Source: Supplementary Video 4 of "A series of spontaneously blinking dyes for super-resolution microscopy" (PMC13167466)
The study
The authors make a set of far-red dyes that switch on and off by themselves, attach them to proteins, DNA or RNA, and test them in single-molecule localization microscopy (SMLM) and super-resolution optical fluctuation imaging (SOFI).

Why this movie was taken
It is part of the tests in living cells. CHO-K1 cells stably expressing HaloTag–paxillin (paxillin is a protein of cell–substrate adhesions) were labelled with the dye JF639b–HaloTag ligand, replated on fibronectin-coated glass, left to spread for 2–4 h and imaged by TIRF with 637 nm excitation. The grey signal is labelled paxillin. The same recording is shown processed three ways: SOFI (left), summed TIRF (middle) and SMLM (right). Camera exposures were 15 ms, continuous for 4 min; each movie frame is made from 500 exposures, so about 7.5 s per frame. Individual images may be repeated in the file. No clock or scale bar is printed.

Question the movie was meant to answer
How does the paxillin signal in a living cell look and behave over time, and how do the three ways of processing the same data compare in different parts of the cell?

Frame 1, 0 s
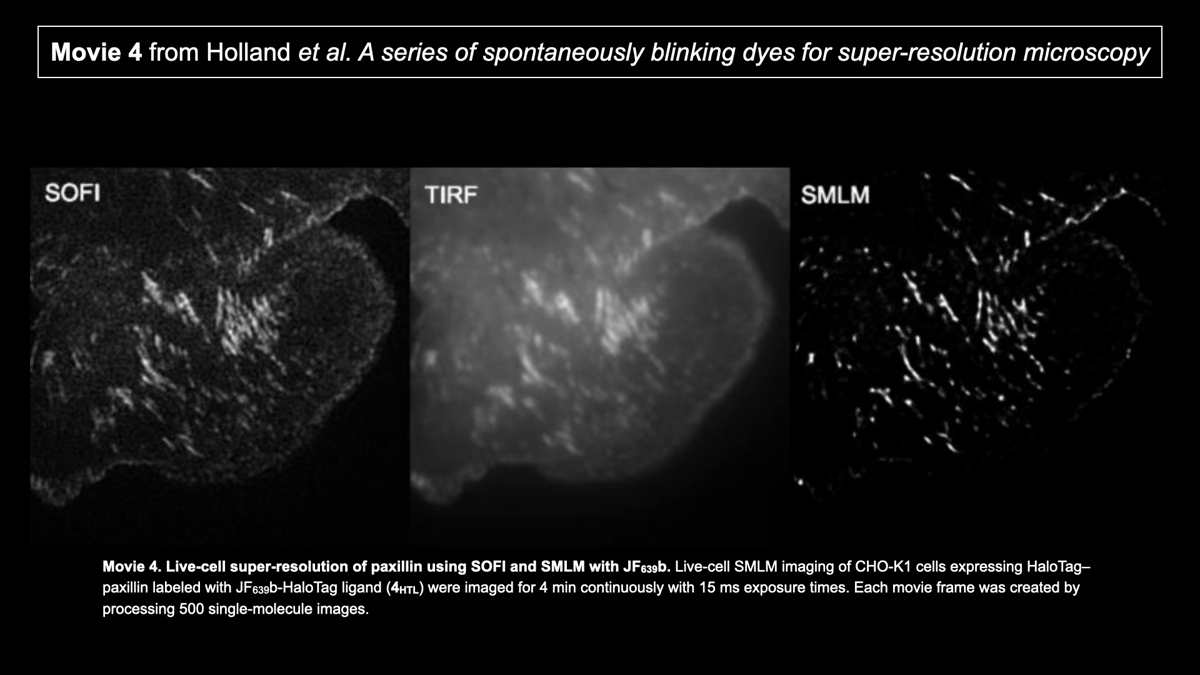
A CHO-K1 cell grips fibronectin through integrins, which talin and vinculin couple to actin. Paxillin is a scaffold on the cytoplasmic side of these adhesions: it docks signalling proteins such as FAK and regulators of Rac, helping to tie adhesion to protrusion. In other cells, small nascent adhesions form under the lamellipodium, and some elongate along actin bundles under myosin tension while the rest disassemble. Paxillin itself swaps with a cytosolic pool within seconds to minutes, so a stable adhesion can have changing occupants.

Here the cell has already spread into a broad, rounded lobe. Behind its margin, paxillin is concentrated in elongated, often parallel adhesions, including a dense cluster, which suggests organised tension along actin bundles. Smaller puncta lie between these and the edge, and a thin paxillin band follows the margin, probably a lamellipodium, though one frame cannot show whether it is advancing. Paxillin also lines the border with the adjoining spread area, possibly a neighbouring cell.

The TIRF haze probably combines diffusing paxillin with out-of-focus light. SOFI suppresses much of it and keeps the margin fairly continuous; SMLM sharpens the adhesions but breaks the margin into dots, probably because mobile or crowded molecules there are harder to localize. The movie will test which structures persist and which remodel over four minutes.

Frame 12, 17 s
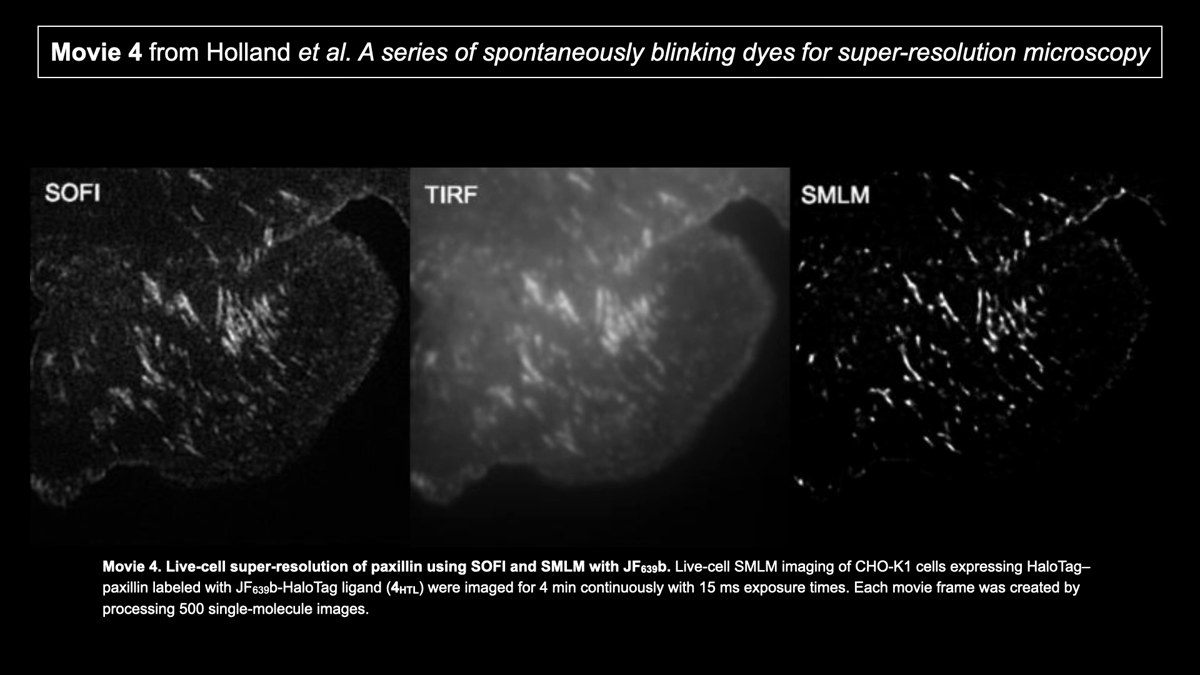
The lobe seems to be pushing its margin outward while its older adhesions hold still. The margin facing open glass shifts slightly outward along the side below the gap to the adjoining area and by a similar amount along the lower edge. The shift is small, but it appears in SOFI and TIRF, and SMLM's dotted free flank follows it, so it is unlikely to be localization noise. It favours the thin paxillin band being a lamellipodium, probably driven outward by Arp2/3-dependent actin assembly; actin is not labelled here.

The dense cluster of parallel adhesions and the others behind it keep their positions and orientations, with no clear sliding or disassembly. Seventeen seconds is short compared with the minutes over which such adhesions typically turn over, and individual paxillin molecules may be exchanging within them unseen. The protruding zone still has only faint puncta; changes in these and in SMLM's dotted margin are within blinking and sampling variation, so I would not call them adhesion births or losses.

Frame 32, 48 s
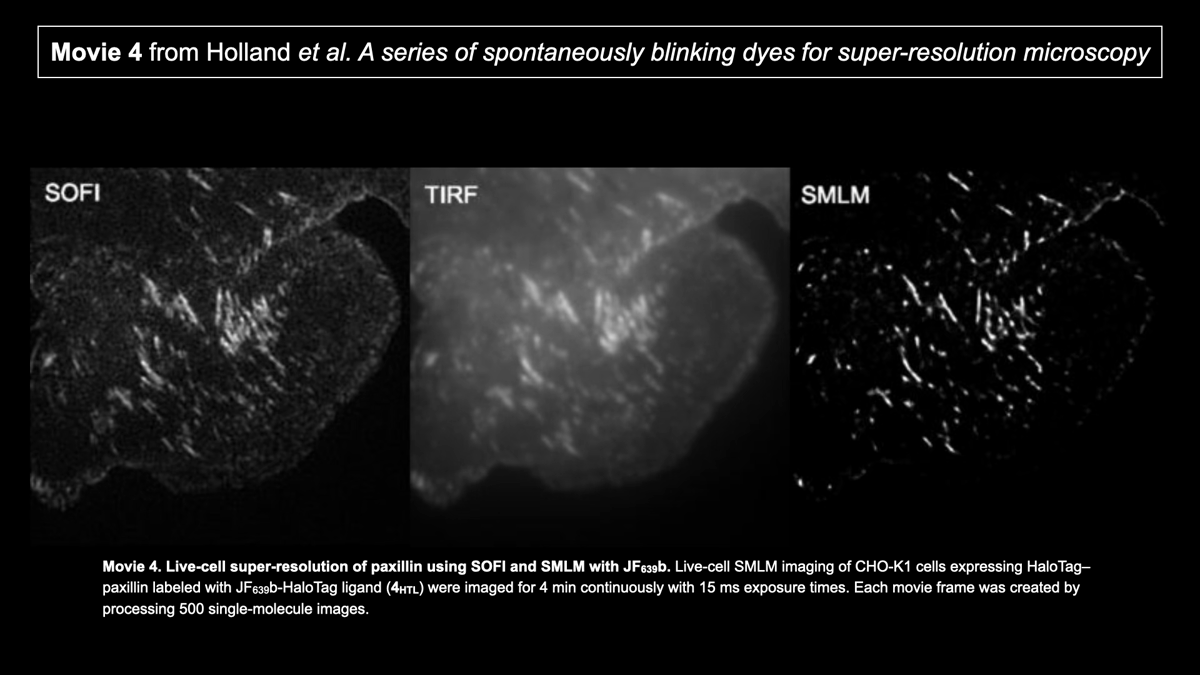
The lobe keeps creeping outward while most of its anchors hold. Protrusion is now clear along both the free flank and the lower margin, and fastest at the end of the lower margin beside the notch, where a shallow bulge has formed; SOFI and TIRF show it, while SMLM samples the thin lower edge too sparsely to follow it. The notch itself hardly moves. This uneven advance fits local differences in actin assembly, membrane tension or retrograde flow, none of which is labelled here.

The dense cluster and neighbouring elongated adhesions keep their positions and spacing, so the edge advances without dragging them along. They probably remain coupled to fibronectin and transmit tension from actin bundles, although position alone does not measure force. One isolated adhesion near the opposite side of the cell behaves differently: it turns by roughly 25 degrees from its starting direction while staying in place, probably because the pull on it has changed direction.

No paxillin-rich, elongated adhesion has clearly formed in the newly covered strip. Farther in, the oblique adhesions between the cluster and the free flank begin to stand out a little more in TIRF and SMLM, a gain still small enough to need confirmation.

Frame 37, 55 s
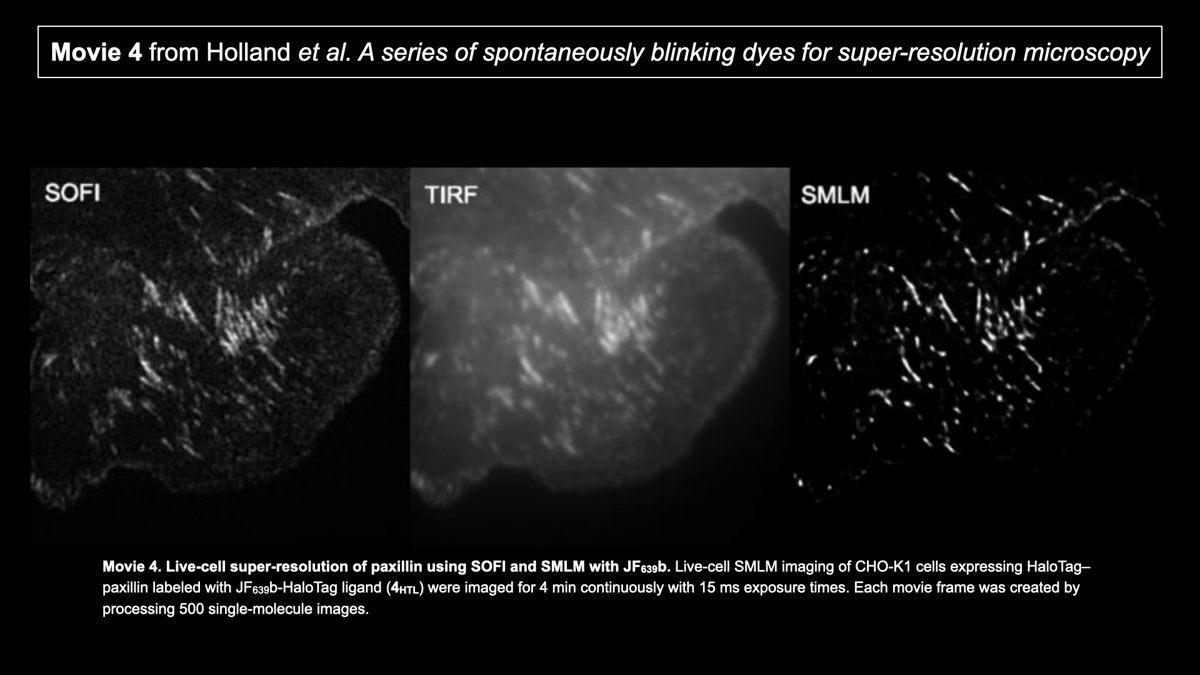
The cell changes little over this single 7.5 s reconstruction step. The lower bulge and the free flank keep nearly the same outline; SOFI and TIRF place the edge slightly farther out, most clearly at the bulge, which is what the earlier slow pace predicts for one step. Protrusion has therefore probably not stopped: actin is likely still assembling at the edge slightly faster than retrograde flow and membrane tension cancel it.

The dense cluster and the elongated adhesions around it again keep their positions and orientations, as expected if their integrin links to fibronectin outlast this interval. Individual streaks there and along the border with the adjoining area change in brightness and apparent length, but not consistently across the three reconstructions. Each frame samples a new set of blinking molecules, so this is better read as sampling variation than as paxillin joining or leaving. The newly covered strip still has no clear elongated adhesion.

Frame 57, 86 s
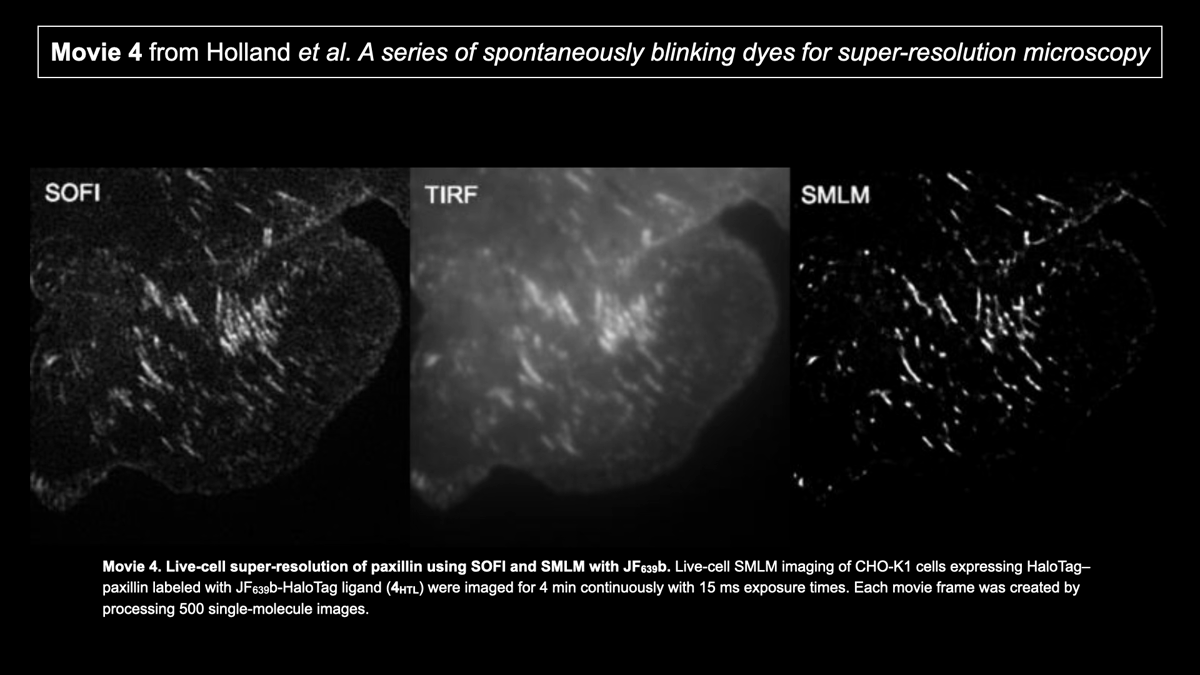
The free flank now runs out of forward drive while adhesions behind it gain paxillin. The flank adds a last small advance and levels off at about 75 s. The middle of the lower bulge advances and slows in the same period, whereas a narrower second protrusion on the far side of the notch is still creeping outward. Actin assembly at the flank is probably now balanced by retrograde flow or membrane tension, neither measured here. As the outermost flank stops, the broad paxillin band behind its rim dims by roughly a tenth in TIRF while the thin rim keeps its signal; because the rest of the cell does not dim, this suggests fewer paxillin molecules there rather than general bleaching.

The dense cluster and its neighbours keep their sites. Between the cluster and the free flank, oblique adhesions strengthen and begin to read as short aligned streaks, with about a fifth more contrast in TIRF and a smaller gain in SMLM. A row of puncta running from the cluster toward the upper flank gains paxillin too. Both rise over successive reconstructions, which is hard to explain by blinking and favours paxillin recruitment.

The border with the adjoining area fluctuates in width and continuity without a trend. No elongated adhesion has clearly matured beneath the recently covered strip.

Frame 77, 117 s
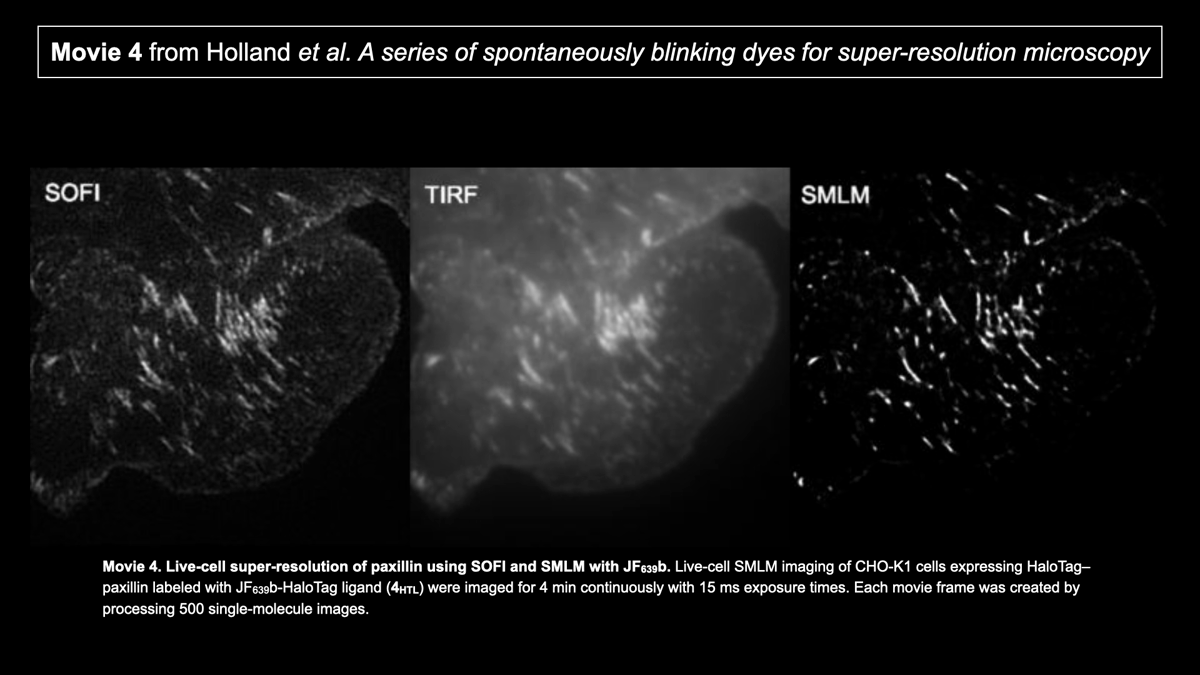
The free flank has stopped, but the cell is still remodelling elsewhere. The lower margin keeps advancing at its end nearest the flank, and the second protrusion beyond the notch also gains ground, so actin assembly there probably still outpaces retrograde flow and membrane tension; neither is measured.

The dense cluster holds its site for nearly two minutes, as expected if its links to fibronectin and actin persist. Beside the pair of long adhesions on the side of the cluster away from the flank, a faint punctum grows into a separate short adhesion, gaining signal in TIRF and SMLM. The oblique adhesions between the cluster and the free flank gain more slowly than before, and the puncta running from the cluster toward the upper flank keep their earlier gain. The isolated adhesion at the opposite side of the cell has turned further from its starting direction.

Behind the lower margin, faint paxillin spots now form a loose arc. It appears in TIRF and SOFI, and by the end SMLM finds weak spots at the same site, so it is unlikely to be a chance of blinking. Small contacts or a membrane fold could both produce it.

The outer flank keeps its thin paxillin rim, while the broader band behind it has nearly stopped fading, which fits a margin that has stopped advancing.

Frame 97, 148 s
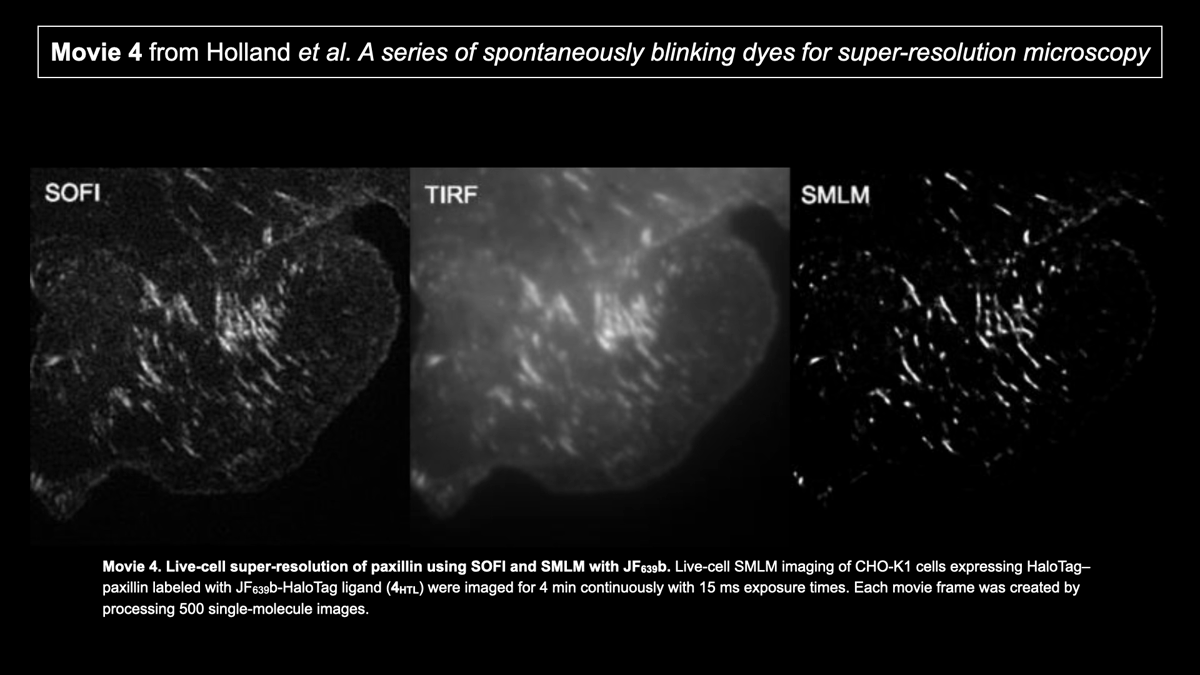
The free flank stays still, but other parts of the edge complete their advance. The end of the lower margin nearest the flank moves outward until about 135 s and then holds, and the second protrusion beyond the notch also gains ground. Protrusion has therefore ended at different times around the cell, which fits locally set balances between actin assembly, retrograde flow and membrane tension.

The dense cluster keeps its site for nearly two and a half minutes but is not unchanged: it gains paxillin in TIRF, mostly in its lower part, where a paxillin bar now joins the lower ends of several streaks in SOFI and SMLM. The bar could be adhesions fusing or new contacts filling the gaps. The row of puncta between the cluster and the upper flank persists and sharpens slightly, which supports small lasting adhesions rather than sampling.

Near the opposite side of the cell, the isolated adhesion that had been turning also begins to slide inward, by about a quarter of its own length. Its fibronectin grip is probably yielding to inward tension, or it is growing at its inner end while losing its outer end.

Behind the lower margin, the paxillin arc strengthens in all three reconstructions. SMLM resolves it as a few separate foci at the sites of the earlier spots, which favours small contacts over a membrane fold.

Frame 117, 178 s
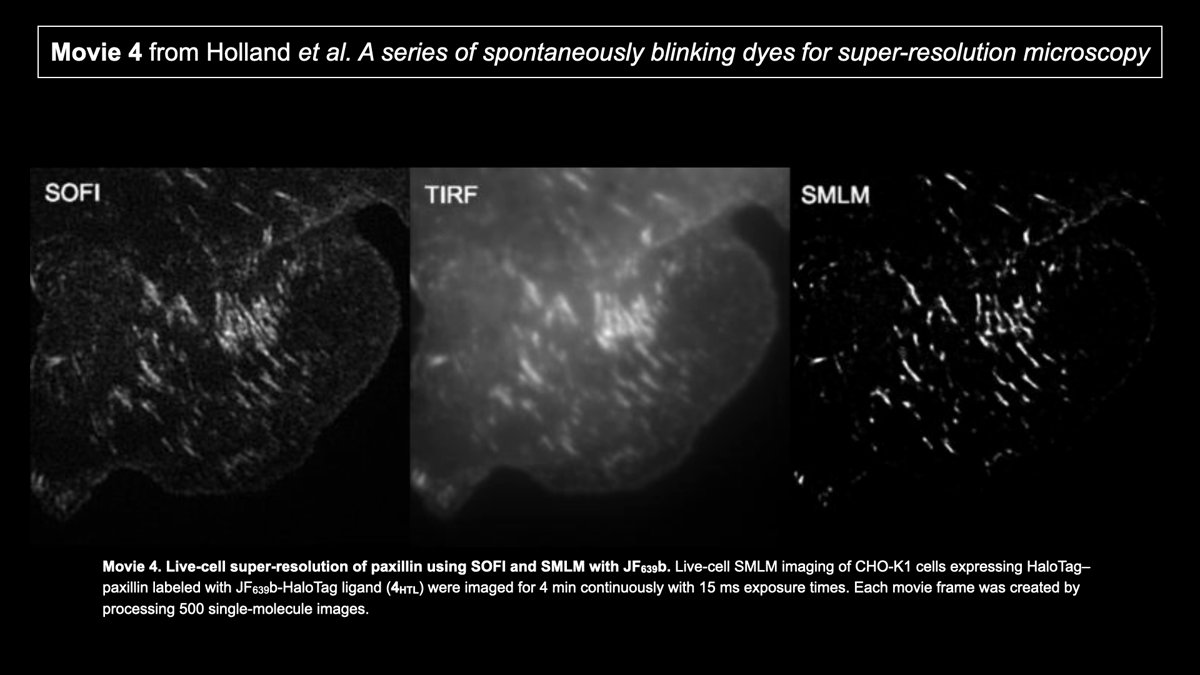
The cell's edge is now close to balance, and none of its margins gains clear ground, while its adhesions keep remodelling. The dense cluster holds its site for almost three minutes, so its links to fibronectin and actin probably outlast many rounds of paxillin exchange, though exchange is not measured here. It gains a little more paxillin in its lower part, and the bar joining its streaks persists.

Behind the lower margin, the arc of paxillin grows more distinct in SOFI and TIRF, with a faint stem toward the edge that gives it a hooked outline. SMLM keeps finding the same three compact foci, brighter than before. Persistence at fixed sites makes random blinking a poor explanation and favours small contacts forming behind the stalled edge. None has become a long adhesion, and a membrane fold cannot be fully excluded.

The oblique adhesions between the cluster and the free flank strengthen by about a tenth in TIRF, a modest gain that continues their earlier rise, so growth is more likely than flicker. In spreading rat fibroblasts, adhesions on filopodia widened once the lamellipodium paused (PMC4167701), which is a comparable sequence.

Near the opposite side of the cell, the isolated adhesion slides farther inward by about a third of its length and points more directly toward the cell interior.

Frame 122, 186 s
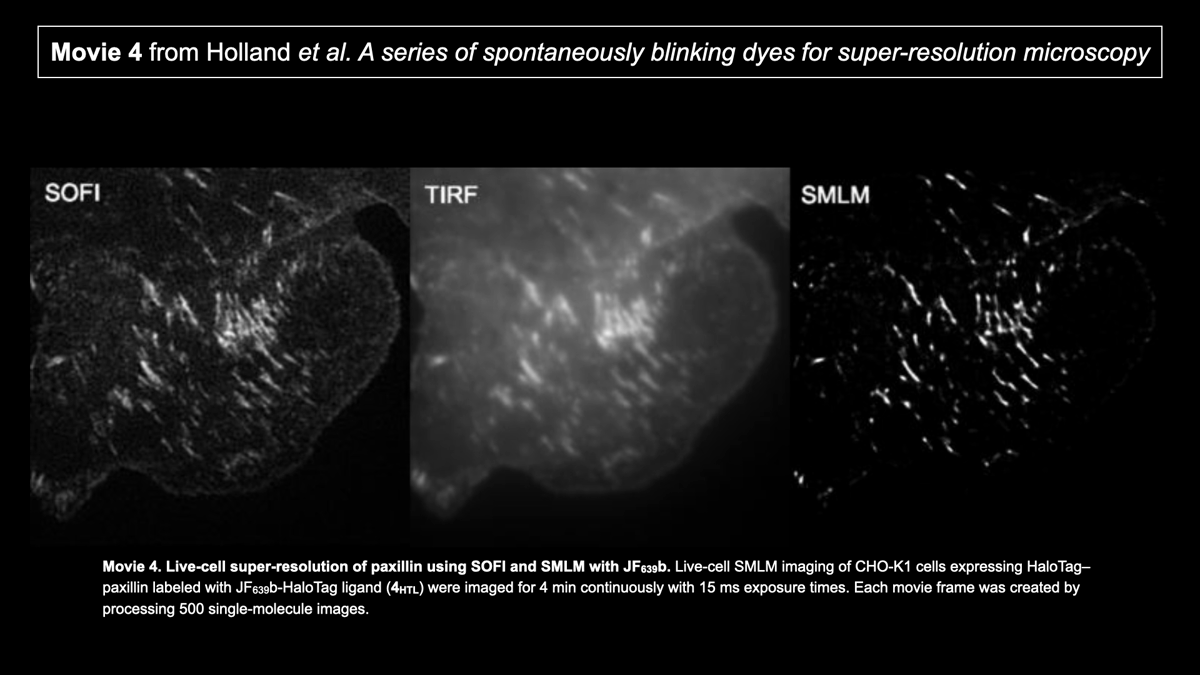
The cell holds its state over this single reconstruction step, with its main adhesions in place and no resolvable advance of the free flank or lower margin. Any actin assembly at the edge is probably still offset by retrograde flow or membrane tension.

The arc of paxillin behind the lower margin stays at the same site in SOFI and TIRF, and SMLM again places compact foci there. Because each reconstruction draws on a new set of exposures, this repeat slightly strengthens the case for a real paxillin-rich structure, probably small contacts. It neither lengthens nor moves, so it shows no sign of maturing, and a membrane fold remains possible.

A line of thin streaks in the adjoining area, pointing toward the dense cluster, stands out more in SOFI. Weaker signal already lay at the same sites with the same orientation, so these are more likely lasting, sparsely sampled adhesions than new ones. The oblique adhesions near the free flank show no resolvable further gain, as expected if they strengthen over tens of seconds.

